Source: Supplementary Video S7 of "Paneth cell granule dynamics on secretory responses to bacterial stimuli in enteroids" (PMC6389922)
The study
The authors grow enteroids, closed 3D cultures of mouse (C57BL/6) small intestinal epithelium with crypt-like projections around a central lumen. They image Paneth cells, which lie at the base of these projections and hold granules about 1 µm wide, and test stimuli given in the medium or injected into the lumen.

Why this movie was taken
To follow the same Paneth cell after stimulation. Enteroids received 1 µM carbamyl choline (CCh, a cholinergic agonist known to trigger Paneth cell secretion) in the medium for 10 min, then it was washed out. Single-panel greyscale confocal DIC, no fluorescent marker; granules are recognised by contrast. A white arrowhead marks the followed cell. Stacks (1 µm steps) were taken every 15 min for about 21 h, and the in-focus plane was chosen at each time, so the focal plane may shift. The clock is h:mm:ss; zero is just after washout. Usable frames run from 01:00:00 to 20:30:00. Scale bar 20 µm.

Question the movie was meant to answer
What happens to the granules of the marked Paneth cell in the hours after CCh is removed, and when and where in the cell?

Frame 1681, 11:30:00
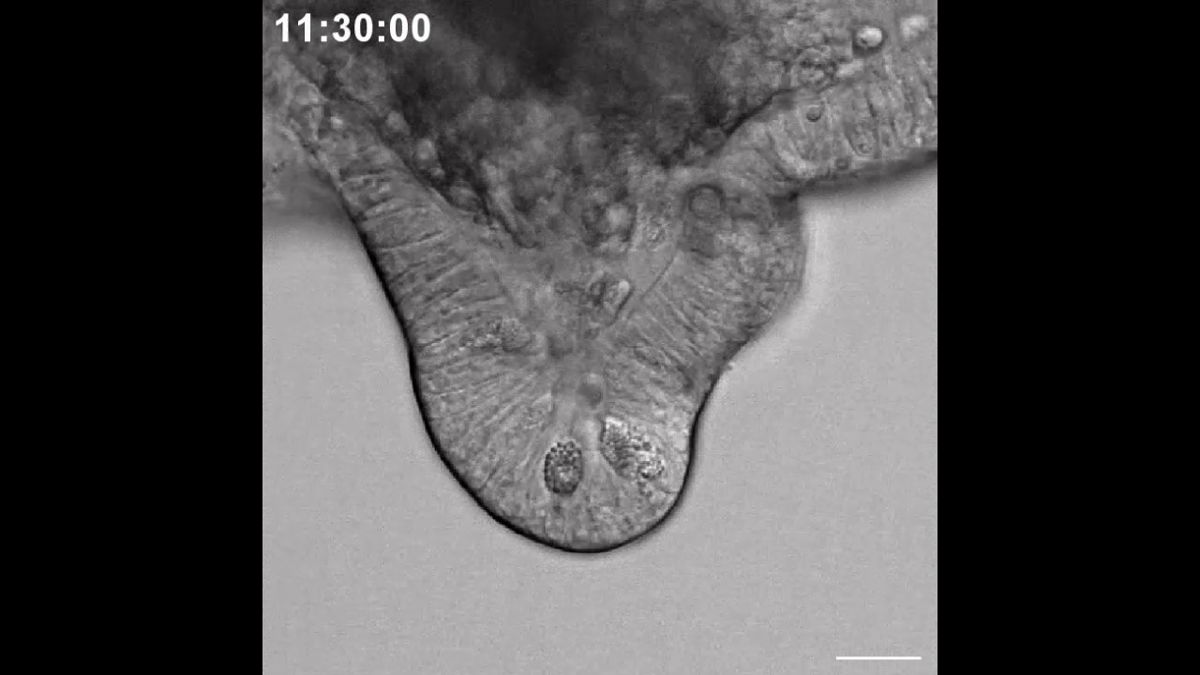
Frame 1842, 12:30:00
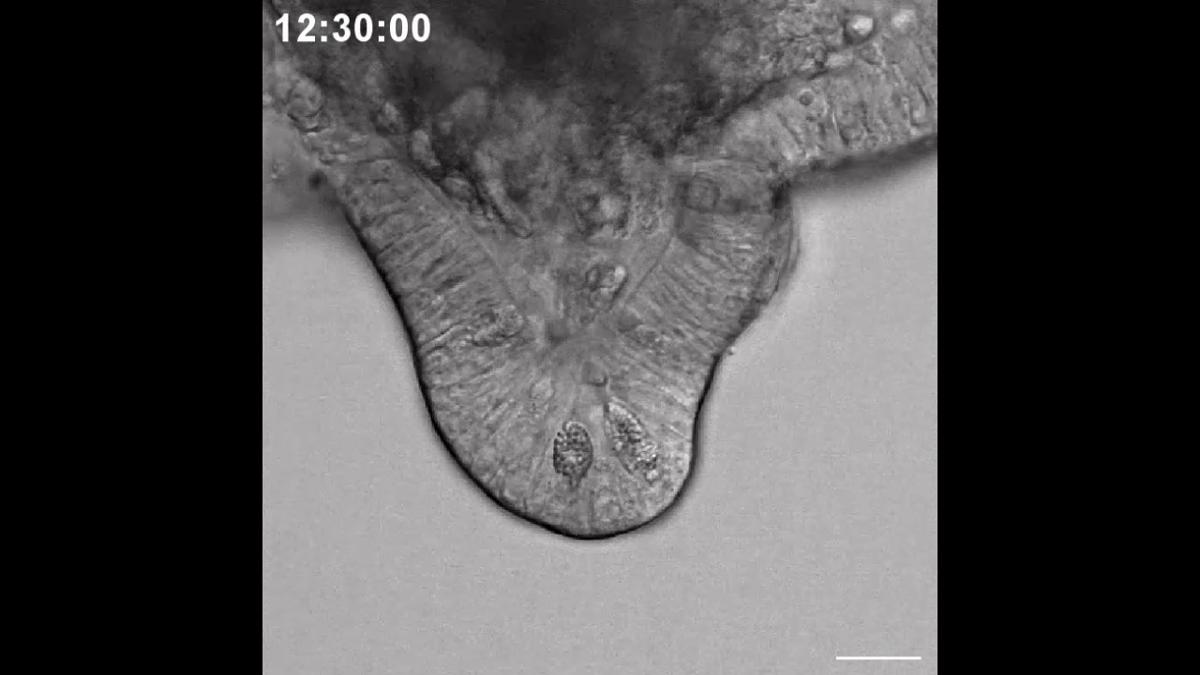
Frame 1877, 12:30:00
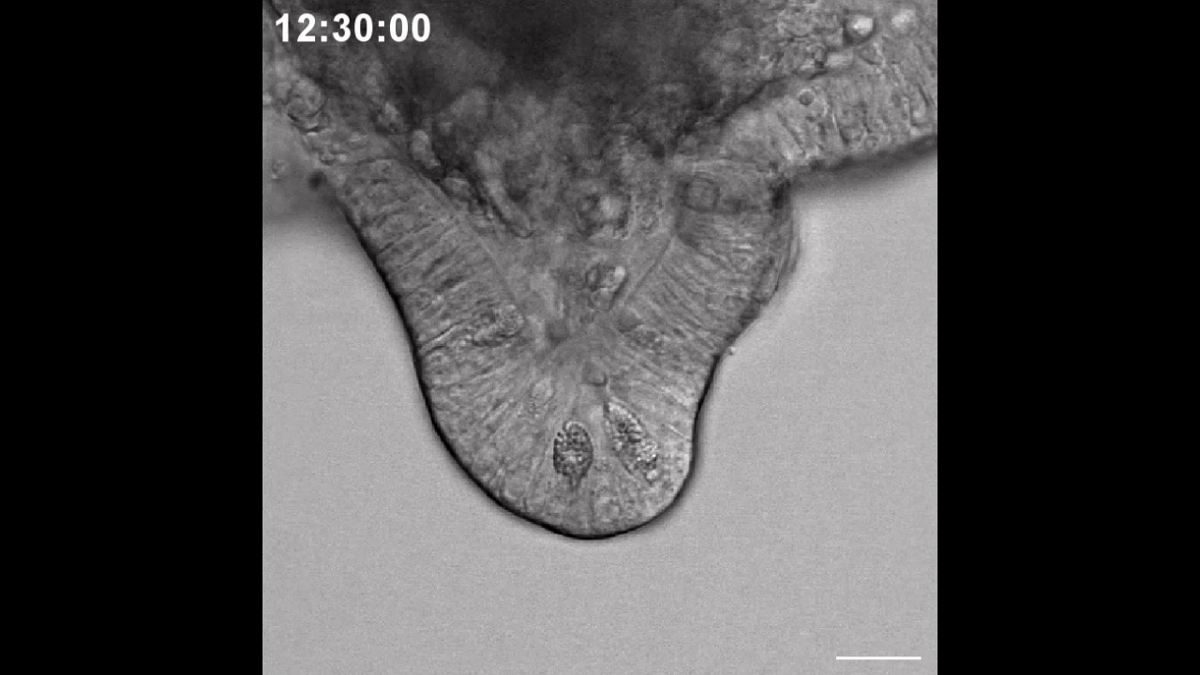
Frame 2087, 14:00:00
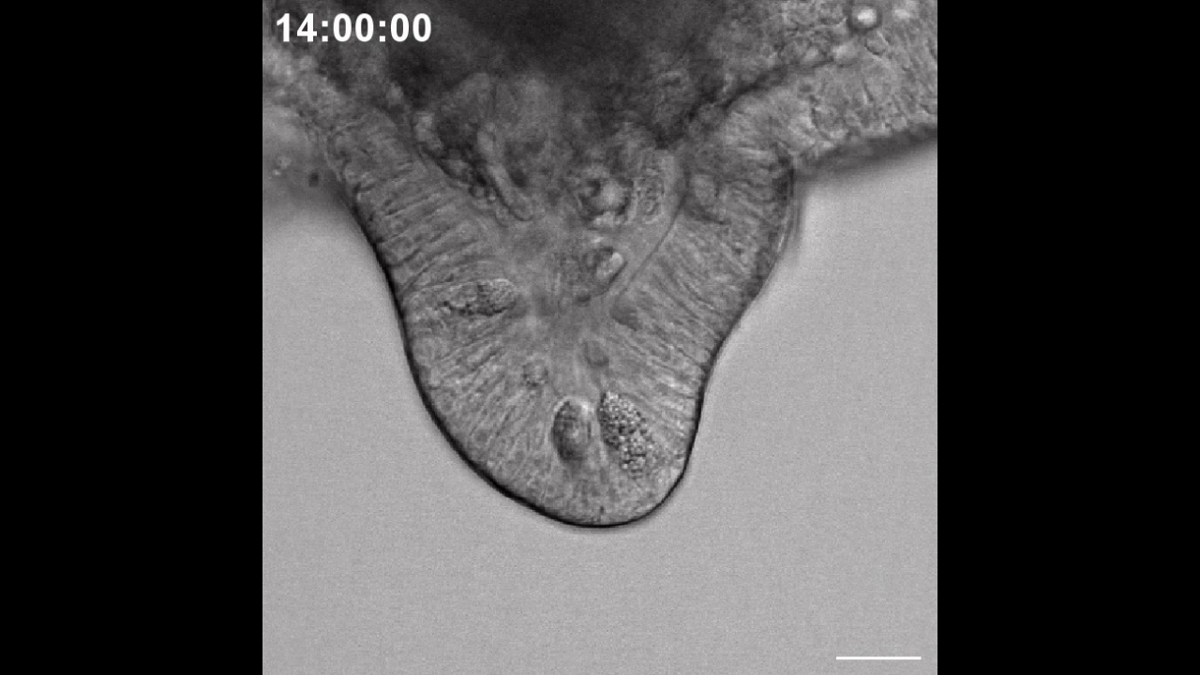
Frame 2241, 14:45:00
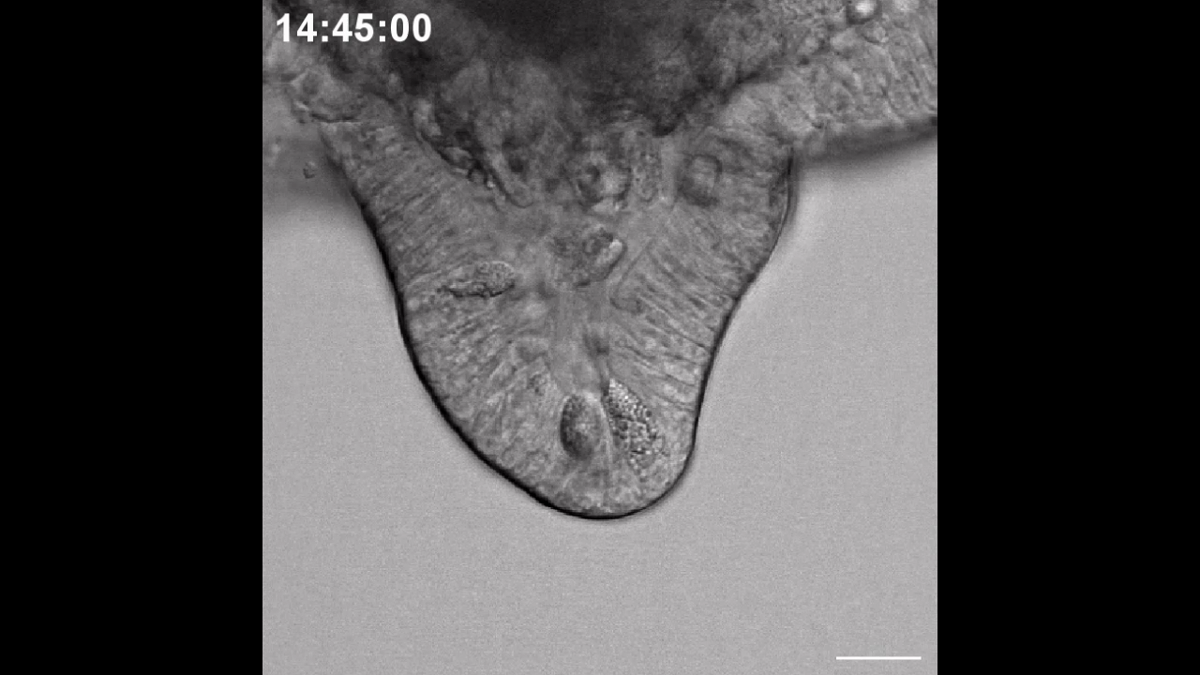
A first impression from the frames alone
Bud wall slides past a nearly fixed luminal landmark, carrying a Paneth cell away from the tip. In the frames, the upper refractile luminal body stays roughly 60 µm from the bud tip from 10:00 to 20:30. The higher Paneth cell starts clearly tipward of it (roughly 10 µm or more) and ends almost level with it. The whole bud shifts in the field, but that cannot change positions inside the bud. The body therefore gives an internal reference for relative movement of about 1 µm per hour. Directional flow of epithelium away from the crypt base is established for proliferating cells, whereas Paneth cells are generally considered to stay at or move toward the base. A granule-filled Paneth cell carried the other way, while the marked cell stays basal, would be unusual. All distances are rough estimates from the sheets. Wall straightening, a second granular cell or a plane change could contribute.

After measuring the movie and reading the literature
Paneth cell drifts from the bud tip
In one cultured gut bud, one granule-filled Paneth cell on the side wall moved about 10 µm further from the bud's tip in the second half of a 20-hour movie, mostly along with the wall around it, but the luminal landmark used to judge this is not fixed and the cause was not tested.

Limits first. This rests on one cell in one bud, in the only hours-long movie. Depth tracking, a proliferation block and an unstimulated control could not be run, and the endpoint arc-length test went against a net slide along the wall after 10 h.

The claim was that the bud wall slides past a nearly fixed luminal body, carrying a Paneth cell from the tip. The displacement of the cell is real in the image plane. From 10:00 to 20:30 it goes from 49.7 to 59.7 µm above the tip, the body from 61.8 to 64.0 µm, and the axial gap closes from 12.1 to 4.3 µm. Varying seeds and windows gives 9.9 µm against 4.2 µm up to 19:15. It is one granular cell throughout half-hourly crops, and Fig. 5a shows it emptying on CCh.

The landmark is not fixed. The body rose about 5 µm at 4-10 h and a second sphere rises nearly as much as the cell; straight-line cell-body distance stays 29-30 µm. Nor is the movement special to the late window, since the cell gained about 9 µm in the first nine hours, and the marked cell also rose about 9.5 µm over the movie.

Is the wall moving with the cell? Partly. After 10 h, unlabelled wall just tipward rises as much as the cell (9.1 against 9.4 µm), but wall just neckward rises 5.3 µm, and the cell outpaces it by 4.2 µm (1.0-7.3). Before 10 h the cell matches the neckward wall instead. Right-wall shifts are mixed. Basal arc from cell to tip grows from 57 to about 77 µm by 14.5-17.5 h, then reads 71 as the wall tilts outward to 34°. Distance to the marked cell grows from 40 to 51 µm.

The best reading is passive carriage in a wall that elongates and then reshapes, about 60%, with retraction and opening-out a close rival. What is seen is relative displacement; proliferation as driver, CCh as trigger and depth movement are untested. Planes were chosen on granule focus.

The passages read in the paper concern granule refilling, and Fig. 5a crops the cell out by 18 h without comment. Other movies opened last minutes. The nearest paper, PMC10438469, already describes axial migration in organoids, slowest for Paneth cells, with neighbours mostly kept. What remains is a single example of expected tissue movement.

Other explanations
Percentages overlap because causes can combine.
1) Retraction and opening-out of the bud as the main cause after 10 h: about 40%. For: no net arc gain (69 -> 71 and 100 -> 99 µm), wall tangent 11 -> 34°, left outline 7.6 µm outward at 60 µm height and constant cell-body distance, cell outpacing neckward wall. Against: arc about 77 µm at 14.5-17.5 h, cell-mark straight distance +11 µm.
2) Luminal contents shifting: contributes to the closing gap. Not the whole story, since the cell also moves from the tip and the marked cell.
3) Cell-autonomous movement past neighbours: about 10%. For: 4.2 µm excess over neckward wall. Against: no excess over tipward wall in the same window; no neighbour exchange seen.
4) Different cell late or plane change: about 10%. Continuous in 30-min crops, but the plane was chosen on granule focus.
5) Stage drift or rigid rotation: <5%. Tip-relative measures; tip-body axis turned about 3° in the sense that would lower the cell (inference from checks coordinates).
6) CCh effect: cannot tell.

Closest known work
NEAREST: PMC10438469 (passages read): all-cell tracking in mouse intestinal organoids; migration along the crypt-villus axis driven by crypt-bottom proliferation, slowest for Paneth cells and immature Paneth/goblet-type cells; most neighbours together after 10 h. Left as new: only a single-cell example, an off-tip Paneth cell after CCh discharge.
PMC4922642 (passages read): Paneth distances from the organoid crypt base, displaced by Eph inhibition; suggests Paneth cells lack mobility. Differs: positions under perturbation, not this track.
PMC7614894 (passages read): conveyor-like upward displacement with retrograde movement in vivo; stem cells.
PMC4204899 (passages read): Paneth cells reach villi in afadin mutants.
PMC9708068 (passages read): crypt tracking in organoids, non-dividing Paneth-like cells at the bottom.
PMC6054609 (passages read): Paneth movement within the crypt base after ablation.

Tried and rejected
Endpoint arc length as proof of flow: against. Broad wall-flow field: left mostly agrees, right mixed, wide intervals. Paired flank test: tipward wall matches after 10 h, neckward does not; reversed before 10 h. Long-range wall-patch tracks: failed back-check. Claim that the marked cell stays still: withdrawn. Tip Paneth track: the template slips from the granule mass onto a dark luminal sphere late on, so not used; a granule mass moves lumenward at 16-18 h and another granular cell appears at the tip by 19 h, extrusion and plane change not separable, not scored.

